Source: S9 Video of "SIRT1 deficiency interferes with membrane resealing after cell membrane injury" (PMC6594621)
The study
The authors ask whether SIRT1, a protein deacetylase, has a role at the plasma membrane of muscle cells. They injure the membrane of cultured mouse C2C12 cells with a laser and compare control cells with cells in which SIRT1 is inhibited or knocked down.

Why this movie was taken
It is the high-magnification control for the knockdown experiment. C2C12 myoblasts were transfected with Control-siRNA and used 48 h later. Green is FM1-43, a membrane-impermeable fluorescent dye in the medium, used to follow dye entry after injury. The red box with a cross probably marks the laser target (the paper describes red X-marks as injury points in its figure). A 1 x 1 µm area was irradiated at 405 nm, five times. Single panel, confocal, 100x objective. Methods give one image about every 5 s, before, during and for 4 min after injury; no clock or scale bar is printed, and the exact injury frame is not stated.

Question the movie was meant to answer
What happens to the membrane and the dye-labelled structures near the injured site after laser irradiation in control cells?

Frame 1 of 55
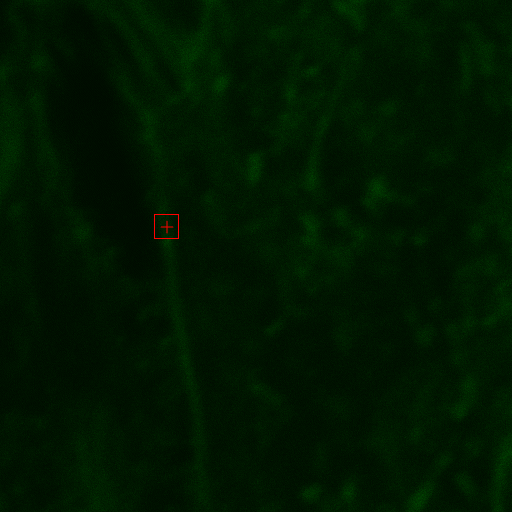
These C2C12 myoblasts, mouse muscle precursors, are bounded by a plasma membrane that keeps millimolar calcium outside and submicromolar calcium inside. FM1-43 fluoresces weakly in water and strongly once inserted into lipid. It cannot cross an intact bilayer, so it stains the outer leaflet and any membrane the cell internalises. The target mark lies on a thin, continuous labelled line, most likely the edge of a myoblast seen side-on. The dark wedge beside it is probably a cell-free gap, and the cell body probably lies on the opposite side.

The laser should tear a small hole here. From other work, calcium entering through such a hole triggers repair by vesicle exocytosis and fusion, annexin assembly, and membrane removal by endocytosis or shedding. Dye would meanwhile reach internal membranes until the hole closes. Control-siRNA leaves SIRT1 in place, so this cell should show the baseline repair response.

For now the membrane appears intact: its line runs unbroken through the target, and no dye builds up inward from it. The faint patches within the cell, some grouped around a darker area that may be the nucleus, are probably endosomes that took up dye before injury, although surface folds could look similar in a single optical section.

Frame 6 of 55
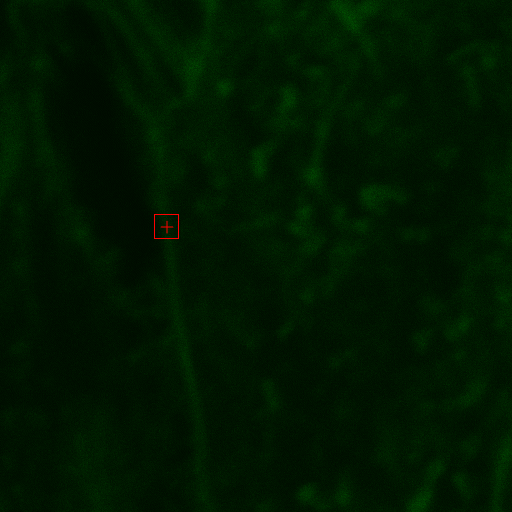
The laser has most likely just struck this myoblast, in the step leading to the last frame. There the membrane line dims abruptly by about 10-20% along roughly 2 µm centred on the target, if the mark spans 1 µm, while the line farther along the straight edge keeps its brightness. Bleaching by the 405 nm beam, or loss of labelled membrane, would be that local; a focus change should not be, although the line on the other side sharpens slightly, so some tilt may add to it. FM1-43 signal within 1.5 µm of the target also rises a little. The companion recordings of this study change at this same step, and those with a clock show a pause of about 11 s there. The line can still be followed, so any hole is small.

Dye-labelled structures deeper in the cell jostle throughout. The elongated patch nearest the target tilts, a branched patch near the supposed nucleus broadens sideways, and another becomes distinct above them by the end. They are probably endosomes being remodelled, or surface folds. These changes are largest in the final step, partly because that interval is probably longer, and they are not aimed at the target.

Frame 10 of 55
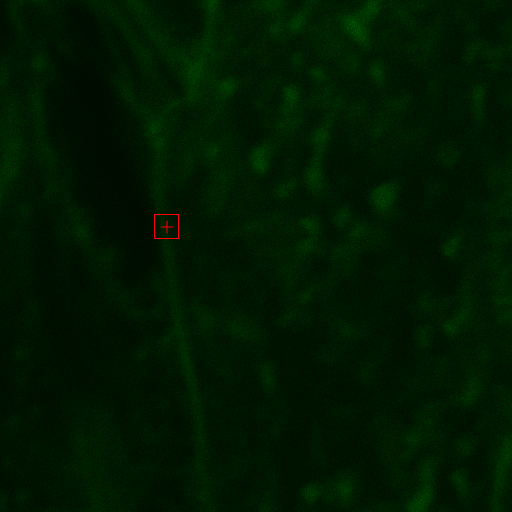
The myoblast now shows the first small response beside the target: its edge begins to bow outward and a little FM1-43 appears inside. Next to the target the membrane moves about 0.15 µm toward the cell-free gap over these 20 s, if the mark spans 1 µm, while the line farther along stays put. Within 4 µm of the target the cytoplasmic dye signal climbs by 10-15%, partly as diffuse patches a few micrometres inside the edge, while the neighbouring cell stays constant. Brief dye entry through a small hole, staining membranes near it, would explain this best; endocytosis or slight refocusing could contribute. A companion control cell (treated with PBS) roughly doubled its signal near the target at once, so any leak here is slight.

Deeper in the cell, the elongated patch beside the supposed nucleus keeps a broad body with a side extension, then becomes compact within the last step. Its centre shifts toward the former extension, which fits a tubule collapsing into its endosome better than a tail pinching off, though tilting or leaving the focal plane could look the same. These deeper changes head in no common direction, so they still look like resting membrane traffic.

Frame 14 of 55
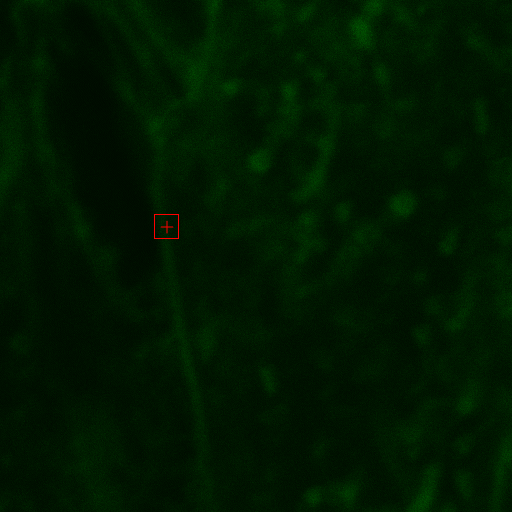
The myoblast's slight dye uptake stops rising near the target, as expected if any hole has already closed. The FM1-43 signal within 4 µm levels off about 20-25 s after the presumed injury, while farther inside it still creeps up, so dye or dyed membrane may be spreading inward. In other cells the first seal usually forms within 10-45 s (PMC6802926). The edge stays continuous and keeps its small outward bow, with almost no further movement.

Deeper structures keep moving without turning toward the target. One rounded body, probably a large endosome, drifts steadily away by about 0.8-0.9 µm in 20 s, if the mark spans 1 µm. In other cells motors run about ten times faster, so slow tethered transport or cytoplasmic drift fits better than a free run. Nearer the target, a beaded, elongated structure curves toward a small separate patch and appears joined to it by the last two frames, which could be endosome contact or fusion, or mere overlap in the section.

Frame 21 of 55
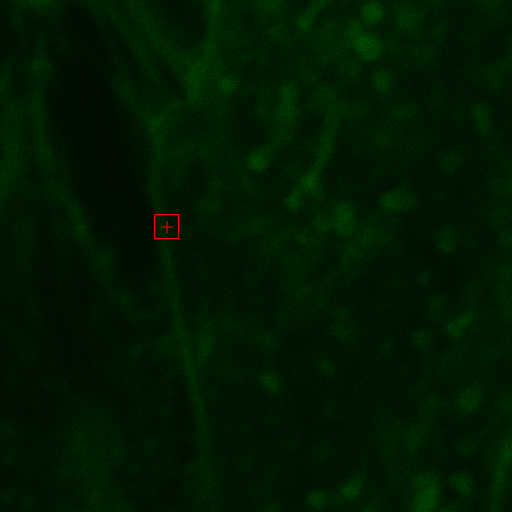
The myoblast takes up no more dye near the target, where FM1-43 signal now eases back, while it reaches its peak several micrometres farther in. That sequence fits a brief intake spreading inward from an edge that no longer leaks, though slow focus change could mimic part of it. The edge stays continuous and bows outward by only about another 0.1 µm.

Internal membranes keep reshaping. The curved, beaded structure slims into a narrower tubule, and its tapered end rounds into a bead behind a constriction by about 15 s. The bead remains attached, so this resembles a tubular endosome preparing to bud, not completed fission; a fold tilting through the section could look similar. The large rounded structure ends its drift and flattens into an oval about 1.4 µm long, if the mark spans 1 µm. Continued motor transport would not explain that well; tugging by tethers, or rotation of an irregular body, would. Between them, a small patch enlarges in the last 10 s while its neighbour persists, so entry into focus or local membrane gain fits better than complete fusion.

These structures lie several micrometres from the target and do not converge on it, so recruitment to the wound remains unsupported.

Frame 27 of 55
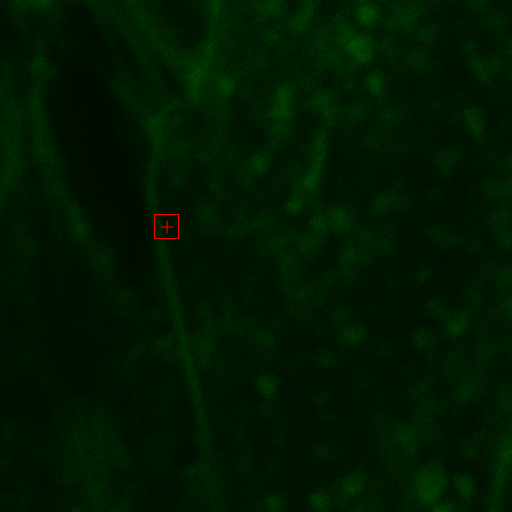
The myoblast's edge bows farther outward beside the target, without leaking. On both sides of the mark the membrane line advances by another 0.15-0.2 µm toward the cell-free gap, if the mark spans 1 µm, and stays continuous. The FM1-43 signal inside is now falling slowly, so the bow is growing after dye entry has ended. Local loss of cortical tension could cause this: in other cells, calcium entering a wound depolymerises cortical actin (PMC8509258), but actin is unlabelled here.

The tubular structure straightens and its far end shortens by nearly 1 µm, mostly about midway, while its terminal bead stays behind a dim neck. Completed budding therefore remains unsupported. The large oval structure fades over the same steps, so both may be tilting out of the section rather than retracting or losing dye.

Several bodies farther from the edge shift together by about 0.3 µm, roughly toward the target side. The opposite membrane hardly moves, arguing against stage drift. Slow cytoplasmic flow or contraction would explain this shared motion better than recruitment, since structures nearer the target barely approach it.

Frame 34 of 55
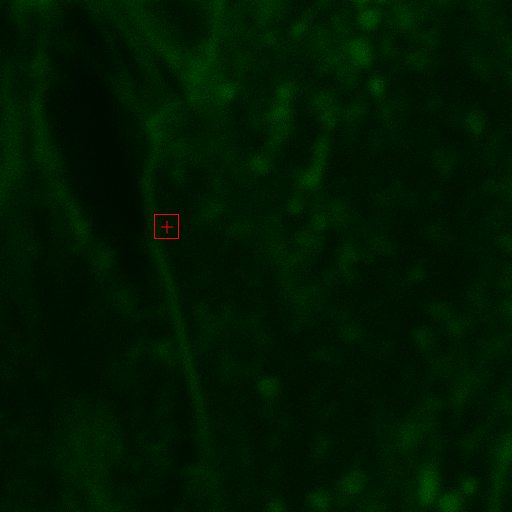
The myoblast's edge keeps bowing toward the cell-free gap, while the FM1-43 signal inside goes on falling slowly. Beside the target the membrane line moves roughly another 0.2 µm outward over about 35 s, if the mark spans 1 µm, and now runs just outside the mark. The membrane farther along on either side barely moves, so this is local bending rather than stage drift. Slackened cortical tension or slow protrusion could cause it, since a bleb usually finishes swelling within about 10-30 s (PMC4632591). The line stays continuous and no new FM1-43 gathers inside, so this bending is not accompanied by a continuing leak.

The tubule's terminal bead now looks separate: the dim neck gives way to a dark gap by about 20 s, and the bead stays apart to the end. This strengthens the case for budding, but the bead barely moves away and dims, so a neck leaving the section remains possible. The neighbouring beaded structure, in contrast, shows a stronger link to its lower bead for much of the interval, probably a tubule lying better in focus. None of these structures moves to the target.

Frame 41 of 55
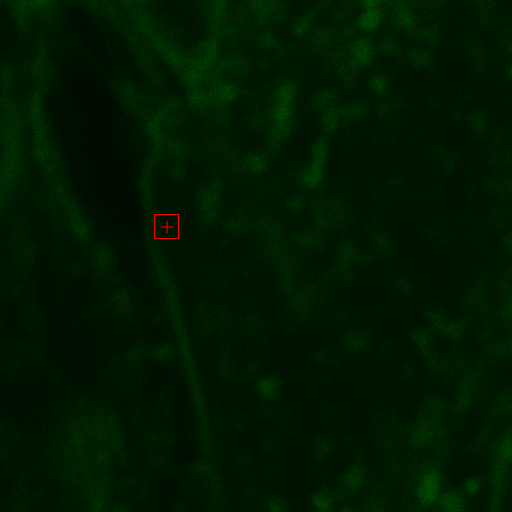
The myoblast gains dye-labelled membrane about 2 µm inside the target, if the mark spans 1 µm, but still shows no leak through its edge. A faint patch that was already there before this interval broadens and brightens within about 10 s and then persists as a larger, diffuse body. It is the only distinct labelled body this close to the target, so vesicle gathering is possible. Late in the interval its centre comes back toward the target by about 0.3 µm, leaving it no closer than at the start. It does not reach the membrane, and no FM1-43 links the two, so an endosome or surface fold entering the section explains it at least as well.

The edge beside the target bows outward by perhaps another 0.1 µm, slower than before, and its line is slightly fainter there but unbroken. Membrane tilting as it bends would dim it without a hole.

The tubule's former terminal bead fades in place over the last 10 s while the tubule stays bright. A bud carried away would have moved, so departure from the focal plane now seems likelier, and the case for completed fission weakens.

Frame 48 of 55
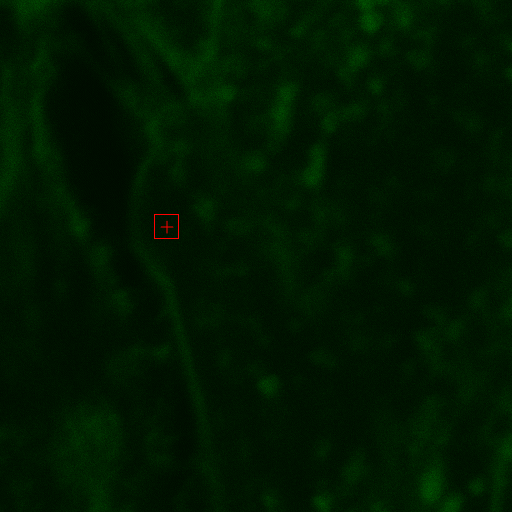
The myoblast's edge now swells outward faster, forming a shallow bulge about 5 µm long and roughly centred on the target, if the mark spans 1 µm. Beside the mark the membrane advances about 0.6 µm into the gap, much of it in the last 15 s or so, while the line beyond each shoulder stays nearly fixed. Cytoplasmic pressure pushing on a locally weakened cortex would produce this shape, so a slow bleb is more plausible than I allowed earlier. Actin-driven protrusion remains possible, as actin is unlabelled. Its position now makes a laser effect more likely, though it does not prove a hole.

The bulging line is faint and diffuse but can still be followed, probably because the membrane is tilted. FM1-43 does not fill the bulge, arguing against a large persistent leak. The diffuse body inside the target becomes compact and its centre ends roughly 0.3 µm closer to it, yet it does not reach the edge, so delivery of repair membrane remains unsupported.

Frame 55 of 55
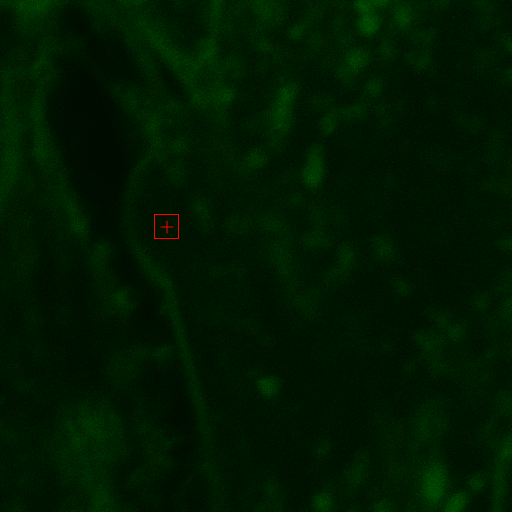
The myoblast's bulge rounds into a smooth arc and then nearly stops growing, as a bleb does when cytoplasmic pressure comes into balance with its membrane and cortex. Beside the target its membrane advances another 0.3-0.4 µm, if the mark spans 1 µm, mostly within the first 15 s, while the shoulders stay anchored 5-6 µm apart. One flank draws back by about 0.2 µm in the last 25 s, so the outline rounds up rather than only expanding; the bulge as a whole has not retracted. The space behind the arc holds no distinct labelled structures, which also fits a bleb filling mainly with cytosol. In other cells, actin rebuilt under a bleb halts and later retracts it; actin is unlabelled here.

The membrane line remains traceable, with no spreading FM1-43 inside. The body nearest the target dims and loses its compact shape without coming closer, so its earlier approach no longer suggests recruitment.

This control cell thus ends with a local bulge and with cytoplasmic dye near the target almost back to its starting level. A small injury that resealed early, followed by slow failure of the local cortex, fits best. The hole and its closure were not seen directly, and a laser that mainly damaged the cortex remains possible.

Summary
C2C12 myoblasts keep calcium out with a plasma membrane backed by an actin cortex. FM1-43 marks their outer leaflet and internalised membrane. In other cells, calcium entering a tear triggers vesicle exocytosis, annexin assembly and damaged-membrane removal, and dye enters until the hole closes.

Here the laser most likely fired between frames 5 and 6: the membrane line dims abruptly along about 2 µm at the target, and the companion recordings change at the same step, with a pause of about 11 s on their clocks. Over the next 20 s FM1-43 signal within 4 µm inside the target reaches about 20% above its starting level, peaks later and farther in, and then declines almost to the start. The edge begins to bow outward in those same seconds, first by 0.2 µm, then slowly to about 0.6 µm by frame 41 and fast around frame 48. It ends as a smooth arc about 1.5 µm beyond its starting line between shoulders 5-6 µm apart, if the mark spans 1 µm. A small hole that resealed early, followed by slow blebbing from a weakened cortex, is the most plausible reading. In other cells, lost membrane-cortex contact lets pressure inflate blebs (PMC8509258).

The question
Partly answered. After the presumed injury the control membrane stays traceable, admits little dye (rise over frames 6-10, then decline), and bulges at the target (frames 10, 27, 41, 48 and 55). Dye-labelled patches brighten a few micrometres inside the edge at frames 6-10, but tracked structures show no net movement toward the target; the nearest body, clearest in frames 37-48, never reaches the edge. A follow-up paper from the same group says SIRT1 inhibition or knockdown disturbs "dynamic aggregation of membrane vesicles" at the injury (PMC9468153); such gathering is not evident in this cell. In the companion Sirt1-siRNA cell, dye doubles near the target at frame 6 and keeps rising farther inside to the end. That contrast fits poorer resealing without SIRT1, but it is one cell each, and a PBS control also took up much dye, so this cell may have been injured lightly. The hole and its closure are not seen.

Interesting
1. The bulge grows for about 4 min, long after dye entry stops, and stays pinned at its shoulders. Ordinary blebs expand for 10-30 s (PMC4632591). The cortex may fail gradually after the membrane has sealed. The order of events is moderately certain; the mechanism is not. Image F-actin and phosphorylated ezrin, and inhibit myosin II: a pressure-driven bleb should shrink.

2. The bulge holds no distinct dye-labelled bodies, and its line becomes fainter as it swells. Cytosol may fill it while internal membranes stay behind, and existing membrane may unfold or thin in label. Confidence is low, because tilt also dims the line. Z-stacks with a membrane-anchored fluorescent protein and a cytosolic marker would separate these.

3. Across the gap, probably in a neighbouring cell, labelled membranes brighten from about frame 30 onward while the far side of the injured cell dims. Opposite changes across the field suggest slow focus tilt, but endocytosis or a response to the injured neighbour remains possible. Confidence is low. Compare uninjured cell pairs in Z-stacks and record neighbour calcium.

